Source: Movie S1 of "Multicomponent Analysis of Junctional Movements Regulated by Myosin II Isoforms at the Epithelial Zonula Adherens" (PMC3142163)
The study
The authors film GFP-tagged E-cadherin, a cell-cell adhesion protein, in live cultured human MCF-7 epithelial cells, and test what two motor proteins, Myosin IIA and Myosin IIB, do at the zonula adherens, the belt-like adhesion structure at the apical contact between cells.

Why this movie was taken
It is the control recording, without Myosin II knockdown. Endogenous human E-cadherin is depleted by shRNA and replaced with mouse E-cadherin-EGFP from the same lentivirus. The single greyscale channel shows E-cadherin-GFP, brighter where there is more of it; it is expected at cell-cell contacts, in an apical ring (zonula adherens) and in puncta over the lateral surfaces. One panel. Each frame is a projection of 16 spinning-disc confocal z-sections (0.6 µm steps), 102 s apart, at 37°C. The printed clock (min:s) runs from 00:00 to 49:18. No scale bar is visible in the frames supplied, and the pixel size of this exported movie is not stated.

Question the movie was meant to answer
How does E-cadherin at cell-cell contacts behave over about 50 min in control cells, and do the contacts change position or shape?

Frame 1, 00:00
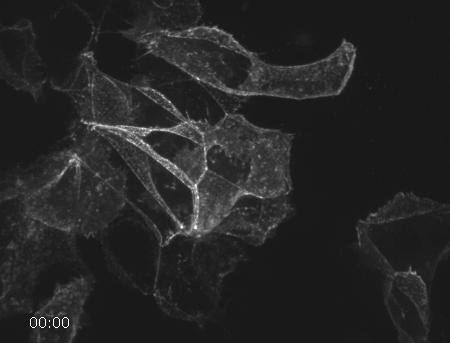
These MCF-7 cells form a small epithelial island with free margins, held together by E-cadherin. From other work, its extracellular domains bind cadherin on the neighbouring cell, while its tail connects through β- and α-catenin to cortical actin. Myosin II pulls on that actin, so a contact is both glue and a tension-bearing cable, and it lasts only while cadherin delivery, clustering and endocytosis stay balanced. This control recording shows how contacts behave with both Myosin II isoforms present, the baseline for removing IIA or IIB.

At the start, the cells have established contacts. E-cadherin-GFP is concentrated where central cells meet, in narrow, fairly straight lines joined at multicellular vertices, as expected if the junctions are under tension, though shape alone does not measure force. Other contacts are broad, speckled bands with brighter edges; these are probably sloping lateral faces flattened by the projection, with cadherin puncta across them and the apical ring along one edge. Outward-facing membranes carry a dimmer, punctate pool, probably unpaired cadherin, and some have fine spikes that look like filopodia or retraction fibres. Brightness differs between cells, probably partly from uneven transgene expression. Whether these contacts are stationary or moving cannot be judged yet.

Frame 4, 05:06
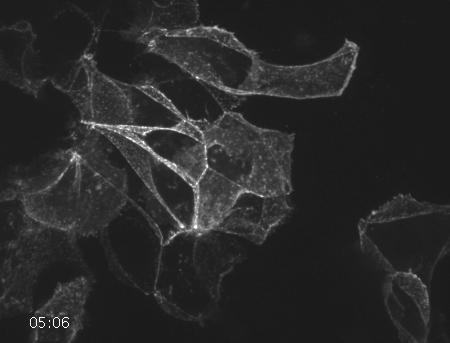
The central junctions keep their connections while individual contact faces remodel. Over five minutes the main multicellular vertices move by less than about one junction width and the short, straight contact between two of them keeps its length, so neighbours remain attached and the network is probably near mechanical balance.

The long oblique contact between two central cells does change. Its speckled E-cadherin band narrows progressively, by about a quarter at its middle. There one edge does nearly all the moving, sweeping across the band toward the opposite edge, which hardly shifts; at the lower end both edges slide together with their vertex. A single optical section of the same cells, recorded in parallel, shows this contact as one thin line, so the band is a sloping face seen in projection. The cells are therefore probably making it more upright by moving one margin of the face relative to the other, perhaps through unequal actomyosin pull from the two sides. Local cadherin loss along that margin could also narrow it.

Free margins shift modestly too: the elongated upper cell's fringe of fine fibres becomes shorter, and its neighbour's far tip advances slightly, consistent with ordinary protrusion and retraction.

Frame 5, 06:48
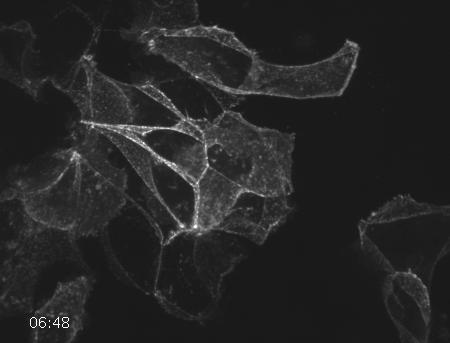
The central cells keep drawing the long oblique contact into a tighter junction, continuing the earlier trend. Its speckled E-cadherin band has narrowed again, and the two edges almost merge along part of its middle, while both ends stay broader and the vertices hold their positions. The cells are therefore reshaping the face between fixed attachments rather than exchanging neighbours. This fits a lateral face becoming more upright, though lateral clustering or cadherin loss remains possible, because the merged stretch does not brighten clearly.

A small, irregular E-cadherin-positive tuft now stands out on one side of the narrowed stretch. It may be a membrane fold or a patch lagging behind the retreating edge. The next broad contact also tapers slightly toward its lower end, so the remodelling may not be confined to one face.

The short contact between the central vertices and the bright lower junction ends persist, so adhesion is maintained during this change.

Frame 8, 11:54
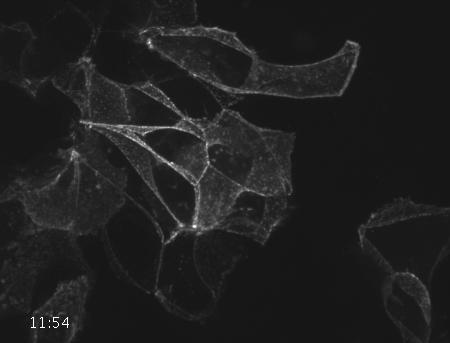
The cells finish closing up the middle of the long oblique contact: its two E-cadherin edges now run as one narrow, straight line there, while both ends still splay into speckled bands. The tuft beside it shrinks over successive minutes and is gone, so it was probably a trailing patch or fold of the lateral face, drawn into the junction or internalised. The neighbouring broad contact also tightens along its lower half, which supports coordinated reshaping of several faces. The vertices stay joined but are not fixed: the upper end of the short central contact has moved by about one junction width away from its lower end, so that contact lengthens slightly. The cells are therefore probably pulling on anchor points that give a little, rather than straightening contacts between rigid posts.

The upper-left cell's faint, rounded edge becomes a straighter, sharper line and seems to draw back, perhaps as an overlapping sheet retracts. However, spiky margins and the speckle on flat cell faces fade at the same time in separate cells, so the lowest focal planes may be leaving the stack.

E-cadherin-GFP dims across nearly the whole island, but the cell-free background dims too. An imaging or display change, with or without bleaching, explains this better than adhesion loss.

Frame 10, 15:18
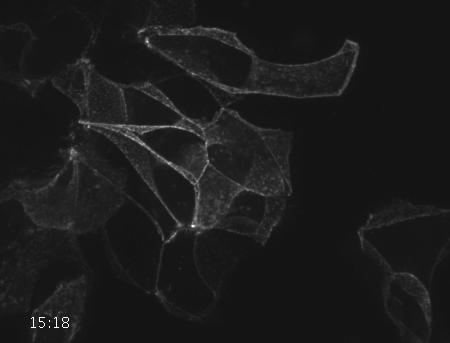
The central cells now mostly hold the junction they have just tightened. The long oblique contact stays narrow through its middle, where it tightens slightly more, and its lower end stays open as two speckled edges. The upper end and the neighbouring broad contact scarcely change. The near-horizontal contact, however, keeps sliding sideways, away from the oblique one, so the network has not come fully to rest. No neighbours are exchanged.

Toward the island's edge, fine detail gives way to smoother lines. The spikes on the margin just above the central junctions fade, the upper-left cell's boundary sharpens into a gently curved line, and an oblique line near the right-hand cells' outer margin becomes more distinct. These cells may be withdrawing thin lamellae. But spiky fringes on separate cells blur in place over the same minutes rather than pulling in, so loss of the lowest focal planes is at least as likely. A single optical section already shows a smooth line beneath the spiky margin at the start, so that line is probably uncovered rather than newly built.

At the lower side, the stretch between the two brightest vertices dims more than the junctions around it, while the spot at the brighter vertex persists. E-cadherin-GFP and the empty background both dim again, so the overall fall does not measure cadherin.

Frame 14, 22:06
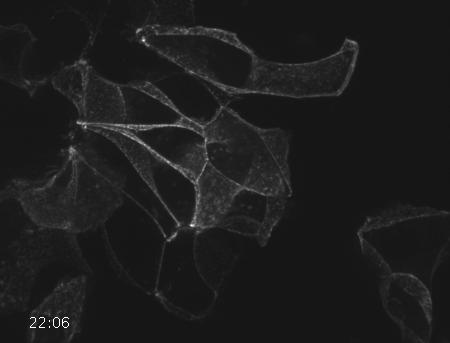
The central cells continue to reshape and move the near-horizontal contact. The wedge of E-cadherin-positive membrane hanging from its middle steadily flattens against the main line, so two edges become a tight, nearly parallel pair. The right half of the contact also shifts bodily away from the oblique contact, by about half its own width in these seven minutes. A single optical section of the same cells shows the same sideways shift, so it is real junction movement and not only a change in the slope of the face. Unequal actomyosin pull from the two flanking cells could drive it. The long oblique contact, in contrast, holds its narrow middle and its splayed lower end.

At the island's lower side, one vertex shifts slightly toward the bright vertex beside it. The short contact between them shortens, while the long, faint contact entering from the upper left loses its bend. Actomyosin pulling along the short contact could produce both changes, but tension is not measured here.

No neighbours are exchanged. Just above the central junctions, the formerly spiky margin is now a smooth, continuous E-cadherin line. The bright lower spot keeps its intensity, and the island as a whole no longer dims, so the earlier fall has levelled off.

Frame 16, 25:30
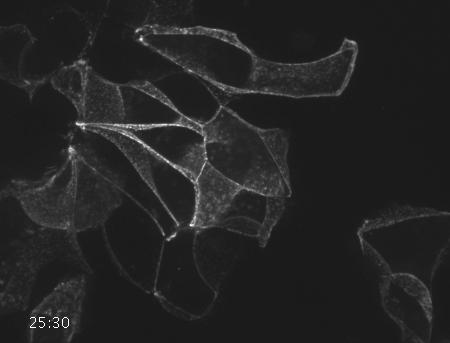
Most of the central junctions now hold their shape, while cells toward the island's edge still change their contacts. In the fan-shaped, spread region on the left, two closely spaced E-cadherin lines run down from the vertex, and one of them can now be followed to the lower margin. The cells there probably meet along a sloping or overlapping contact whose two edges lie close together, and the line may be consolidating or simply easier to resolve. The vertex above this fan and the left-hand vertex of the central contacts have been approaching each other throughout, and the gap between them is now about a quarter smaller than at the start. The spread cells or the cortex between them are probably contracting. At the island's right edge, the lower contact now reaches the outer corner as a continuous line.

The long oblique contact's lower end stays splayed, the flattened wedge persists, and the central vertices keep their connections, so remodelling continues without neighbour exchange.

E-cadherin-GFP looks brighter across the island, but distant cells and the background brighten too, so an imaging or display change is more likely than recruitment.

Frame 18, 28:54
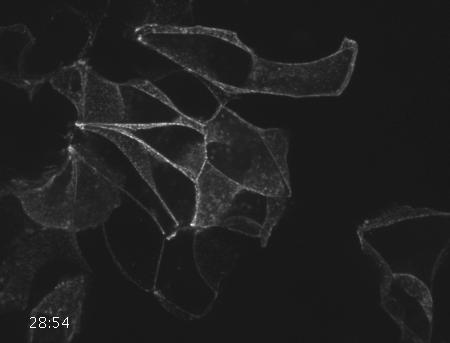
The central cells mostly hold their contacts over these three and a half minutes. The main vertices, the short contact between them and the tightened long oblique junction all persist without neighbour exchange, and the neighbouring broad contact stays a speckled wedge that tapers toward its lower end. Straight, stable junctions fit balanced pulling by cortical actomyosin on anchored cadherin. Stability does not mean the molecules are still: in other epithelia, E-cadherin keeps turning over within junctions of constant shape, which these frames cannot measure.

In the fan-shaped region, two closely spaced E-cadherin lines still run below the vertex, so the cells there keep two membrane edges close together without merging them.

E-cadherin-GFP dims again across the island and in separate cells, while the central junctions stay continuous. Bleaching or an imaging change is therefore likelier than coordinated cadherin loss.

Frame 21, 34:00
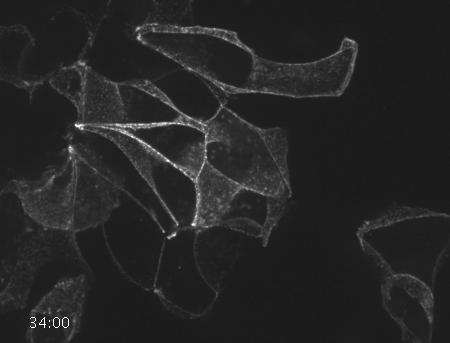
The central cells keep their adhesive network essentially unchanged over these five minutes. The vertices stay put, the short contact between the central vertices keeps its length, and no neighbours are exchanged. Cadherin anchorage and cortical pull therefore probably remain close to balance.

The tightened faces have not sealed into permanently single lines. Beside the upper third of the long oblique contact, where the band had closed to one line, a second, fainter E-cadherin edge becomes resolvable from about 30:36 and stays. The lower end has kept its two edges all along, and the middle between them remains narrow. The cells are probably letting this part of the lateral face tilt again. Crisper signal could help reveal the second edge, but it already shows before the signal brightens and its separation then stays steady.

At the lower right, the lens-shaped contact flattens a little, and its upper edge joins more smoothly with the line toward the bright vertex, perhaps as overlapping membranes come together.

E-cadherin-GFP brightens again across the island and in separate cells, so an imaging or display change remains likelier than recruitment. Dimming and rebound alike are poor measures of cadherin amount here.

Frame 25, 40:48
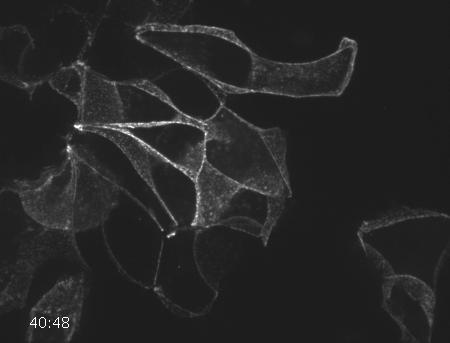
The central cells mostly hold their adhesive network for nearly seven minutes: the main vertices, the short contact between them and the bright lower vertex keep their arrangement, and no neighbours are exchanged. After about 40 minutes, this control island has narrowed contact faces and has also let the near-horizontal contact and several vertices drift slowly, all without breaking attachments. Unequal actomyosin pull on anchored cadherin would explain that, though force is not measured.

Through the middle of the long oblique contact the E-cadherin line stays narrow, while its lower end remains splayed and speckled. The second edge beside its upper third is still there at the same spacing, so that part of the face has stayed partly open and was not just a brief flicker.

Beside the short central contact, the cell's E-cadherin-positive patch gradually loses its curved lower rim. The cell is probably flattening or withdrawing a membrane fold there, although endocytosis or a focal shift could also blur it. The junction next to the patch stays continuous, so this change does not disrupt adhesion.

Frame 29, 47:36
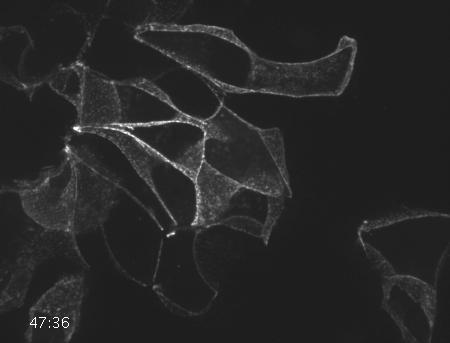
The central cells keep their connections through this interval, and the slow approach of the two left-hand vertices continues. The vertex where the long oblique and near-horizontal contacts converge shifts over successive minutes toward the vertex above the fan-shaped region, while the right-hand central vertices move less, so whole-field drift is unlikely. Earlier the fan vertex did much of the moving; now it is mainly its partner. The gap is more than a third smaller than at the start, probably because cortical actomyosin pulls harder on that side or the spread cells there are retracting. The contacts attached to the moving vertex remain joined to it, so adhesion carries the shift without breaking.

At the island's right edge, the upper corner of the thin, triangular margin draws inward while the oblique line beside it stays put, which fits withdrawal of an overlapping lamella.

The network is thus steady in its connections but not fixed in position. No central neighbours are exchanged. The oblique contact stays narrow through its middle, while the second edge beside its upper third moves slightly farther out.

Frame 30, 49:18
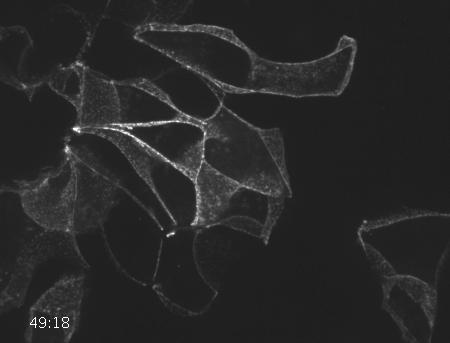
The cells make no clear change to their contacts in this last 102 s. The central junctions keep their shape and connections, and the gap between the two left-hand vertices stays the same within what can be resolved over one interval, which is too short to say that their slow approach has stopped.

Over the whole recording, these control cells keep E-cadherin concentrated at their central contacts and exchange no central neighbours. They still remodel and move them. The long oblique contact narrowed early and has stayed narrow through its middle, the right half of the near-horizontal contact slid sideways by two to three times its own width, and several vertices shifted with their contacts. At the island's lower side, the stretch between two vertices that began bright is now only a faint line. Cells with both Myosin II isoforms thus maintain a persistent but mobile adhesive network, probably by balancing cortical pull against cadherin anchorage. What each isoform contributes cannot be read from this control alone; that needs the knockdown recordings.

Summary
These MCF-7 cells stay joined through E-cadherin, which binds cadherin on the neighbouring cell and, from other work, links through catenins to actin that Myosin II pulls on. At 00:00, E-cadherin-GFP marks narrow central junctions and broad, speckled bands. A single optical section of the same cells shows the central bands as thin lines, so they are probably sloping lateral faces. By 11:54 the cells have narrowed the long oblique contact through its middle, and it stays narrow there to 49:18, although a second edge reappears beside its upper third from about 30:36. The near-horizontal contact flattens by about 22:06, and its right half slides sideways throughout, by two to three times its own width. The two left-hand vertices approach each other over the whole recording. The central cells exchange no neighbours.

From about 06:48 to 25:30, spiky and speckled low membrane fades at the margins, in separate cells too. Part of that is probably loss of the lowest focal planes rather than retraction. Unequal cortical pull against cadherin anchorage probably explains this persistent yet mobile network, but force is not measured. Brightness falls and rebounds across separate cells and the empty background, so it does not track cadherin amount reliably.

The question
Control cells keep E-cadherin concentrated in continuous central contacts for the full recording, and those contacts do change both shape and position. Comparing 00:00 with 11:54 shows the oblique contact narrowing; 25:30, 34:00 and 49:18 show the near-horizontal contact still moving sideways and the left-hand vertices converging. The upper of the two right-hand central vertices also moves, mostly in the first 20 minutes.

The movie answers clearly on persistence, shape and movement, but only partly on E-cadherin behaviour. Projection merges apical ring with lateral puncta, intensity varies globally, and turnover is invisible. Without a scale, movement cannot be given in micrometres. Myosin's role needs the knockdown movies. In MDCK cell doublets, Myosin IIA favours how long new junctions last and Myosin IIB their straightness and spatial stability (PMC6756789).

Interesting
1. The two left-hand vertices close about two-fifths of the gap between them from 00:00 to 49:18, the fan vertex moving mostly early and its partner mostly later. Local contraction or retraction of the spread cells could pull them together. I am confident of the movement, not its cause. Laser ablation between them, with actin and Myosin II imaging, would test this.

2. Just above the central junctions, a spiky cell margin at 00:00 and 11:54 becomes a smooth E-cadherin line by 22:06. The single section already shows a smooth line there at 00:00, and fringes on separate cells blur in place, so the spikes probably retracted or left focus, uncovering an existing line. Confidence that this is not a newly matured junction is moderate. Unprojected z-stacks reaching the substrate would separate retraction from focus loss.

3. At the lower side, the brightest E-cadherin spot is at one vertex at 00:00 and 11:54. By 49:18 a short rod at its left neighbour is as bright, while the stretch between them has faded to a faint line. Their separation hardly changes. Cadherin may redistribute or be lost from that stretch, or membrane may fold or change focus. Confidence in a real redistribution is low to moderate. Unprojected z-stacks with a membrane marker, then photoactivatable E-cadherin, would test it.

